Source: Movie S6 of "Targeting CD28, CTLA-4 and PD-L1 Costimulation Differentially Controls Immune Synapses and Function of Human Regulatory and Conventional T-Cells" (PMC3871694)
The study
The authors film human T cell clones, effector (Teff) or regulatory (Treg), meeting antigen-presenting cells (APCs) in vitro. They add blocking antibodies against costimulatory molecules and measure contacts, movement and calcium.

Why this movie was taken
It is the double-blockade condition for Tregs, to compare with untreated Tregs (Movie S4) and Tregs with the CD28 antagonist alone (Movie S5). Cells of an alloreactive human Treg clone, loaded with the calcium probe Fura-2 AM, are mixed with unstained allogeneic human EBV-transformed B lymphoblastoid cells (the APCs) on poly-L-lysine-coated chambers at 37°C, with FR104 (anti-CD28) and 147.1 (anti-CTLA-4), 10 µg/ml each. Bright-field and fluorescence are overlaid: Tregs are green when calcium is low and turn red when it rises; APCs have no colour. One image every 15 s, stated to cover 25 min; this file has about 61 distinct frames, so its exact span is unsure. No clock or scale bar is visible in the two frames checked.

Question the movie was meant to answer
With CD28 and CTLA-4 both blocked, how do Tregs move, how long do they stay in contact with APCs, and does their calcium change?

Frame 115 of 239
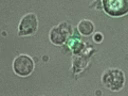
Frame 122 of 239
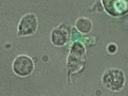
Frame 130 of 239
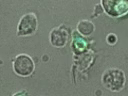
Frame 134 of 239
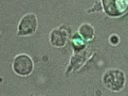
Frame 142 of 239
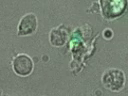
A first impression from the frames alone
The Treg and its partner appear to rotate around each other in one direction, rather than the Treg only crawling on a passive cell. Seen: relative to the partner, the Treg lies above it (115-130), at its upper left (142), to its left (146-150), below left (154-156), below (162), below right (169-176) and finally to its right, leaving (181-183). This is one continuous turn of well over half a circle in about 4 min, if images are 15 s apart. Over the same period the partner's process goes from pointing down (122-134) to pointing up and right (142-156), and the small round cell passes from upper right to lower left. All three turn the same way. The central granular APC and the fixed substrate specks do not turn, so this is not stage movement. Known: adherent cell pairs in other systems can rotate persistently when each cell polarises along the other's flank. Inference: with no stop signal, two motile cells that adhere may turn mutual traction into rotation, prolonging contact and sampling much of the partner's surface. The notes describe each step but not the consistent direction.

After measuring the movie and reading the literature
A regulatory T cell circles its partner
In one contact, a regulatory T cell slid about three quarters of the way round another cell in one direction and left, while that cell's body stayed in place and only its long arm changed sides, so the pair did not turn as a unit.

In this movie a regulatory T cell (Treg), with CD28 and CTLA-4 blocked, meets an unstained, ruffling cell. The first reader proposed that the two turn round each other. What cannot be tested comes first: no mark on the partner can be read at this resolution, so turning on its own axis is open, and no paralysed partner was filmed.

The Treg's circuit is real, in one contact of one. Its bearing from the partner's round body first wobbles with a slight clockwise drift (107-138), then runs counter-clockwise from 138 to 181 by 285-289 deg in 11 of 11 steps, or 258 deg in 10 of 11 with an unassisted search that misfits frame 181. Substrate specks move at most 0.3 px. The turn thus begins at 138, not 115, and lasts about 2.5 min if images are 15 s apart.

A pair rotating as a unit should swing about a shared centre. The partner's body does not: an unadjusted search finds it within 3.6 px of one place in all 11 images of the turn, while the Treg travels 63 px. Its arm does change from down to upper right, but through images showing two arms, and then it keeps to that sector while the Treg covers its last half circle. Before any Treg touched it, its body had drifted the other way. The small round cell is nearly lost at 142-162 and remains at the left after the Treg has gone; it does not turn in step.

Against my reading, the arm change and the Treg's fastest turning coincide at 138-150 with the same sense, and 258-289 deg is more than a straight passer could sweep. A push, a contact response, or chance could explain the coincidence; none was tested.

Comparisons are modest. An earlier Treg in this movie passes a fixed APC in the same sense, through about 90 deg at close range, without any partner turning being needed. None of the 5 other movies shows a comparable circuit: S4's Treg stays within 151-195 deg of a fixed cell, S3's Teff shifts and parks without stepwise link to its APC, and in S5 an APC slides past a nearly still Treg.

The source paper reports contact times, tracks and calcium, and pairs travelling together under CD28 blockade alone; I found no circling. Crawling while engaged is known; true pair rotation elsewhere involves both cells. I judge this one example of an engaged T cell crawling round an anchored cell.

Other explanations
1. Mutual rotation of the pair (first reader): about 8%. For: same sense and timing at 138-150. Against: partner body does not orbit (11 of 11 images); arm does not follow during the second half. Not excluded: partner turning on its own axis during 138-150.
2. Push or contact response: the Treg entering the gap at 142-150 displaces or repolarises the partner. About 10% as main cause; may also add to the best explanation. For: timing. Against: a right-side ruffle or arm is present at 111-138, before that. One event, untested.
3. Stage or flow artefact: under 2%. Substrate specks move at most 0.3 px; the dark bead wanders on its own path.
Round cell turning with the pair: more simply a cell that trails or is handed on; it stays at the left after the Treg has gone. Tethering is not shown.

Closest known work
Nearest: PMC5775504 (opened at passages): T cells keep crawling (kinapse) while durably engaged on cell-sized stimulatory spots. Same: engaged T cell moves over a stimulating surface. Differs: printed spots, no Treg, no live partner, no circuit angle. Left as new: only one Treg's about three-quarter circuit of a live, self-reshaping partner under double blockade.
PMC8100528 (opened at passages): CD8 T cells scan over and under astrocytes, or oscillate round an attachment. Same: motile T cell on a living cell. Differs: cell types; no one-way circuit.
PMC10259515 (opened at passages): sibling hair cells rotate up to 180 deg round their shared centre, both moving. This is true pair rotation; the S6 partner does not orbit.
PMC3509022 (opened): same group's abstract; contact, motility and calcium figures only, no turning.
Peripolesis, lymphocytes moving round another cell, is recalled only; searches 23 and 30 returned no paper describing it.

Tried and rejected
Automatic partner-body mask after contact: contaminated by neighbours. First circle-finder control was seeded off the cell and failed; reseeded, it works. Hand-adjusted nucleus positions replaced as main evidence by the unadjusted search. My earlier statement that all stationary cells move no more than 0.6 px was too broad. S3 co-rotation: early levels match only, no step match. S5 circle fits moderate. S1 and S2 not measured. Ten searches, several off-topic (20-26, 30-32).

